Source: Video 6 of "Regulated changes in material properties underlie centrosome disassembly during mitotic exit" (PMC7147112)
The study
The authors use FLUCS, in which a rapidly scanned 1,455-nm infrared laser drives flows in the cytoplasm, to push on centrosomes inside living one-cell worm embryos. They ask how the pericentriolar material (PCM), the protein mass around the centrioles, responds to force at different cell cycle stages.

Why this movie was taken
High flow (40 mW laser) was applied continuously to one centrosome, beginning in metaphase and continuing into anaphase; the other was not targeted. The caption does not say which one was targeted. No RNAi or drug is mentioned. Green is SPD-5, the main PCM scaffold protein (GFP in the caption; the main text mentions an mMaple tag). Magenta is mCherry-histone H2B, marking chromosomes. Colours are overlaid on a transmitted-light view of the embryo. Single panel, single confocal plane; 15 frames about 2 s apart, clock from 00:00 to 00:28 (min:s). No scale bar.

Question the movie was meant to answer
How does the PCM of the targeted centrosome respond to flow over this period, and does its response depend on cell cycle stage?

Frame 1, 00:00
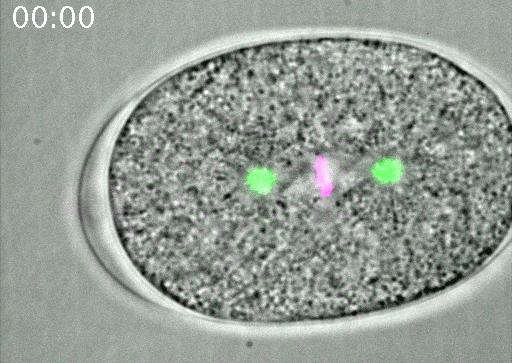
This one-cell worm embryo has assembled its first mitotic spindle and is in metaphase: the H2B-marked chromosomes form a single compact plate between two centrosomes, with no sister separation yet. Each centrosome is a pair of centrioles (not resolved here) wrapped in PCM, whose SPD-5 scaffold appears as a compact, nearly round mass. The two masses are similar in size, as expected for PCM that has finished growing. Between them, the spindle shows in transmitted light as a smoother zone, because its dense microtubules largely exclude yolk granules.

From other work, PLK-1 phosphorylation and SPD-2 promote SPD-5 assembly, and the scaffold recruits the factors that nucleate microtubules. Those microtubules hold the chromosomes and also reach the cortex, where dynein pulls on them, so PCM must bear load while the spindle is positioned. Around anaphase, PLK-1 support falls and PP2A phosphatase activity helps dismantle the scaffold, while cortical pulling tears it apart.

The laser-driven flow adds an external load to one centrosome, testing whether its scaffold resists, deforms or breaks, and whether that changes as the cycle advances. For now neither SPD-5 mass is visibly stretched or broken, so this frame does not reveal which one is targeted.

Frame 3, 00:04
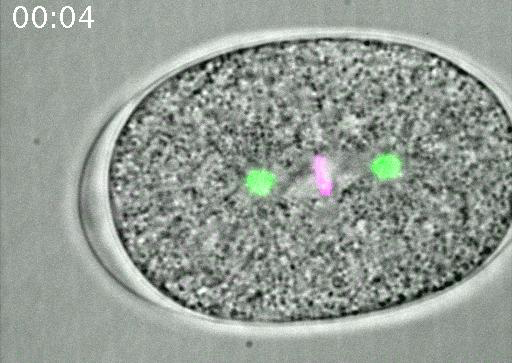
The spindle is turning slightly as one unit while the cell stays in metaphase. The two centrosomes shift sideways in opposite directions around a nearly stationary chromosome plate, tilting the spindle by about three degrees, and the distance between them hardly changes. The centrosome farther from the visible gap between embryo and eggshell starts first and moves farther, by a small fraction of its own diameter.

Both SPD-5 masses remain compact and nearly round, with no tail or lost fragments. The yolk granules, which would betray a strong laser-driven stream, stay almost in register around the centrosome nearer the gap; around the mobile one they drift slowly along with it. The PCM is therefore probably carrying only its normal spindle load, so its compactness is a baseline rather than proof that it resists flow.

Uneven dynein pulling from the cortex can tilt a spindle in this way, and a weak flow cannot be excluded, so the target is not yet identified. H2B still marks a single plate, so sister chromatids have not visibly separated and the anaphase response remains untested.

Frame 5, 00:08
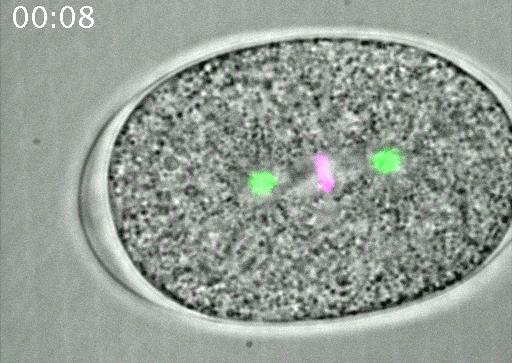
The laser-driven flow becomes visible in the last two seconds, and it runs through the centrosome nearer the eggshell gap while the cell is still in metaphase. Yolk granules in a band crossing that centrosome abruptly lose register, and between it and one lateral cortex they stream sideways, across the spindle axis. This makes the gap-side centrosome the likely flow target; spindle movement alone would not put the strongest granule motion in a band beside a nearly stationary pole.

Its PCM has not yet yielded: the SPD-5 mass is as round as at the start and shifts only slightly, toward the chromosomes. Load has probably acted for only a second or two, too briefly to show whether the scaffold resists.

The far centrosome continues sideways by roughly a fifth of its diameter, and the H2B plate shifts a little the same way. Granules around that pole move with it, so spindle tilting, dynein pulling and return flow could all contribute. Chromatids have not visibly separated and the poles have not moved apart, so the anaphase test has not begun.

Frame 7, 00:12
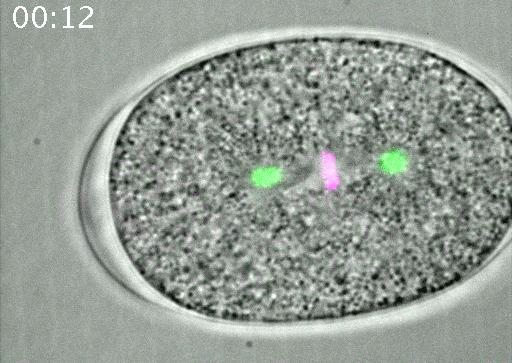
The PCM of the centrosome nearer the eggshell gap has begun to deform, within about four seconds of the flow appearing across it. Its SPD-5 mass first draws out a blunt corner toward the chromosomes, then flattens into an oval about one and a half times longer than wide. The whole centrosome moves sideways, mostly in the last two seconds, and the granules immediately around it move the same way, so the flow is probably carrying it. The partner's PCM stays nearly round.

The long axis lies roughly along the spindle, across the sideways motion. The scaffold is therefore not simply being smeared downstream; it is probably yielding between the flow and its microtubule anchorage, although cortical pulling or a tilt out of focus could contribute. The main mass remains continuous; a faint haze on its trailing side is too weak to call shed SPD-5.

The spindle's tilt is reversing, and the chromosomes and far pole shift away from the gap. The poles are barely farther apart and H2B still marks one plate, so deformation begins before visible chromatid separation.

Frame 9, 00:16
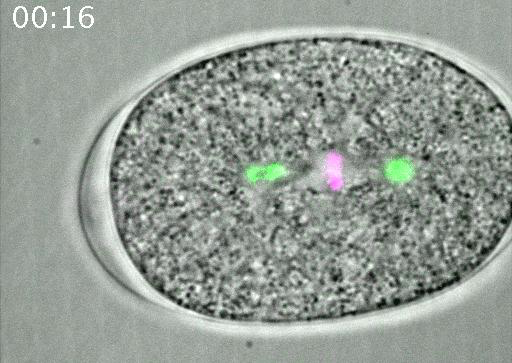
The PCM of the centrosome nearer the eggshell gap is now being stretched along the spindle axis and is starting to thin in the middle. Its SPD-5 mass lengthens from about one and a half to more than two times its width while narrowing; a faint dip appears halfway, and by the end two lobes are joined by a dimmer waist. Its ends move apart while its centre shifts only slightly, which suggests opposing forces rather than simple drift. Because the flow first ran across the spindle, microtubules probably pull the loaded scaffold both ways, toward the chromosomes and, through astral fibres and dynein, toward the cortex. A focal shift alone would not easily explain this sustained lengthening.

The partner's PCM stays round, as expected if the stretched centrosome is the target. The lobes could also reflect separating centrioles, which are not labelled, but the scaffold remains connected.

The spindle continues to level out and its poles separate by roughly 5%. Most of that gain lies between the stretched mass and the chromosomes; the partner's distance from them grows only about 2%, so it is weak evidence for anaphase. H2B still shows no clear sister separation, so the PCM yields before visible segregation, though the underlying biochemical switch may already have begun.

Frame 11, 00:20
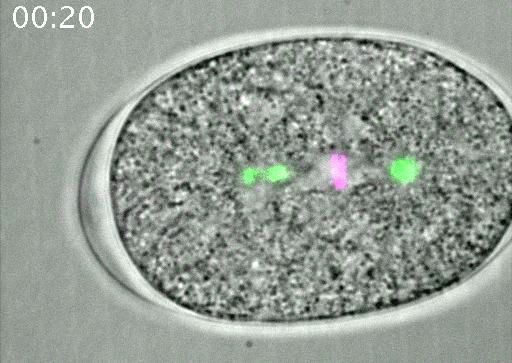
The PCM of the stretched centrosome is failing at its waist: SPD-5 now forms a smaller lobe on the eggshell-gap side and a larger lobe facing the chromosomes, joined by a thin, dimmer neck. The lobe centres move about a third farther apart, and both contribute: the outer lobe moves toward the gap while the inner lobe moves the opposite way. The inner lobe travels with the chromosomes and partner and keeps its distance from both almost unchanged, so it is still coupled to the spindle, probably through microtubules, while the outer lobe is left behind.

Yolk granules between the outer lobe and the gap begin to drift toward the gap too. The flow may be carrying that lobe, or dynein pulling on its astral microtubules may be dragging lobe and granules together. Each lobe could contain a centriole.

The spacing from inner lobe to partner grows by less than 2%, so the spindle itself is not lengthening; the new length lies within the broken PCM. The partner's PCM stays round, making general dissolution unlikely, although cortical forces can differ between poles.

H2B still marks one plate. Near-rupture therefore precedes visible sister separation, perhaps reflecting scaffold weakening around anaphase onset, but force accumulated over the twelve to fourteen seconds since flow appeared could also explain it.

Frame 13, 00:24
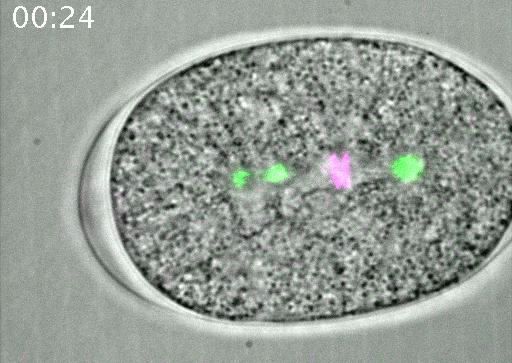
The PCM of the stretched centrosome has broken almost completely in two as the chromosomes enter anaphase. The SPD-5 neck fades over these four seconds until only a trace just above background bridges the pieces. The lobe centres end about a third farther apart, almost entirely because the smaller outer piece speeds up toward the eggshell gap, moving slightly sideways as well. Granules beside it stream the same way a little more slowly, so the piece is moving with the surrounding cytoplasm, whether flow carries both or dynein-pulled astral microtubules drag both. The inner piece hardly moves, consistent with spindle microtubules still holding it.

The H2B plate widens and notches at one edge after two seconds, then shows two ridges along most of its length, the first clear sign of sisters parting. Stretching and necking came before this, so the scaffold was already yielding by late metaphase, while near-complete rupture coincides with anaphase onset. Falling PLK-1 support and stronger dynein pulling probably add to the flow; in unperturbed embryos, cortical pulling ruptures SPD-5 into packets late in mitosis (PMC6684319). Their shares cannot be separated here.

The partner's PCM stays whole as its pole moves slightly outward. A granule-poor zone beside the broken centrosome is perhaps microtubule- or membrane-rich cytoplasm.

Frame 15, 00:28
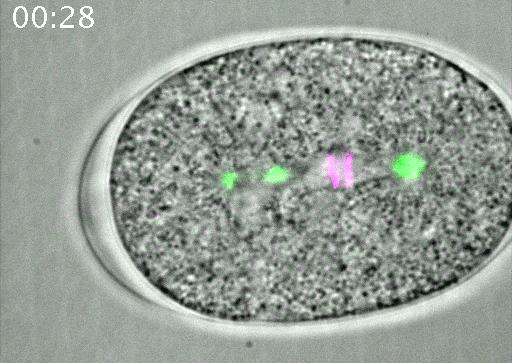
Sister chromatids have now separated, while the broken centrosome's two PCM pieces keep moving apart. H2B resolves into two parallel plates, so anaphase is unmistakable. The outer SPD-5 piece travels steadily toward the eggshell gap, with nearby granules streaming the same way, and widens the lobe spacing by about another third with no sign of recoil. Faint SPD-5 still lies between the pieces, probably scaffold remnants too weak to restrain them. Both pieces shrink by about a tenth, from material loss or slipping out of focus, while the partner's PCM holds its size.

The inner piece stays put, and its distance to the intact partner grows only about 1%. Outward force is therefore moving the detached piece without noticeably lengthening the spindle, as expected if the rupture has broken the load path. The sister plates nevertheless separate by a further two fifths, so each moves closer to its own pole. Worm zygotes normally show such poleward movement in the first fifty seconds of anaphase (PMC12621997); midzone pushing could give the same geometry.

Local flow explains the difference between the poles best, probably acting on an anaphase-weakened scaffold with help from dynein. Because loading continued into anaphase, this embryo alone cannot separate cell cycle stage from accumulated strain.

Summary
In this one-cell embryo, the PCM surrounds the centrioles and anchors microtubules that link the chromosomes to cortical dynein, so its SPD-5 scaffold must bear spindle forces. The laser flow adds load to one centrosome. From 00:00 to 00:06, in metaphase, yolk granules show no strong flow and both SPD-5 masses are compact while the spindle tilts slightly. Between 00:06 and 00:08 granules begin streaming in a band through the centrosome nearer the eggshell gap, marking it as the likely target. By 00:12 its PCM had flattened into an oval, and by 00:16 it had stretched along the spindle axis into two lobes. A thin neck joined them at 00:20, and rupture was nearly complete at 00:24; the H2B plate first notched at 00:22. At 00:28 the sisters were clearly apart, the smaller outer piece had moved farther toward the gap, and faint SPD-5 remained between the pieces. The inner piece stayed with the spindle, probably through microtubules. The partner's PCM stayed whole.

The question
Partly answered. The targeted centrosome, inferred from the granule flow and because only it deformed, began to yield within about four seconds of visible flow (00:10–00:12), necked (00:16–00:20) and fragmented around anaphase onset (00:22–00:28). Its compactness before 00:06 is probably a baseline without strong flow, not evidence that it resisted. The study's companion movies at the same laser power help: in a metaphase embryo, the loaded PCM flattened but stayed in one piece through nearly fifty seconds of flow, while in an anaphase embryo it formed two lobes within about eight seconds and then broke. The embryo here behaves more like the anaphase one, although yielding began before sisters visibly parted. That fits a scaffold weakening around the metaphase–anaphase transition; in extruded centrosomes, too, SPD-5 persists in metaphase and is lost in anaphase (PMC12677620). Within this embryo, stage and accumulated strain remain mixed, and dynein pulling probably contributed. Repeated brief flow pulses timed to anaphase onset, with flow speed measured, would separate them.

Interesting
First, the flow initially ran across the spindle, yet the PCM stretched and split along it, into two unequal pieces. Flow may weaken the scaffold while microtubules pull it apart. Each piece may hold a centriole, since PCM normally holds the pair together until about two minutes into anaphase (PMC3722485). I am moderately unsure; GPR-1/2 depletion would test the pulling, and a centriole marker such as SAS-4 with z-stacks would test the pieces and show whether SPD-5 was lost or left focus.

Second, from 00:24 to 00:28 the sisters separated by two fifths more while the distance from inner piece to intact partner grew only about 1%. Each plate moved closer to its pole, so poleward movement, midzone pushing, or both act here. I am fairly confident of the geometry, less of the cause; depleting the kinesin KLP-7, or ablating the midzone, with tubulin labelled, would distinguish them.

Third, the chromosomes and intact pole shifted away from the gap by about half a centrosome diameter between 00:08 and 00:20, starting as the flow appeared and before full rupture. This could be normal posterior displacement, flow, or weakened pulling at the damaged pole. The shift is clear, the cause uncertain. A PAR-2 marker, unheated controls, and GPR-1/2 depletion could distinguish these.

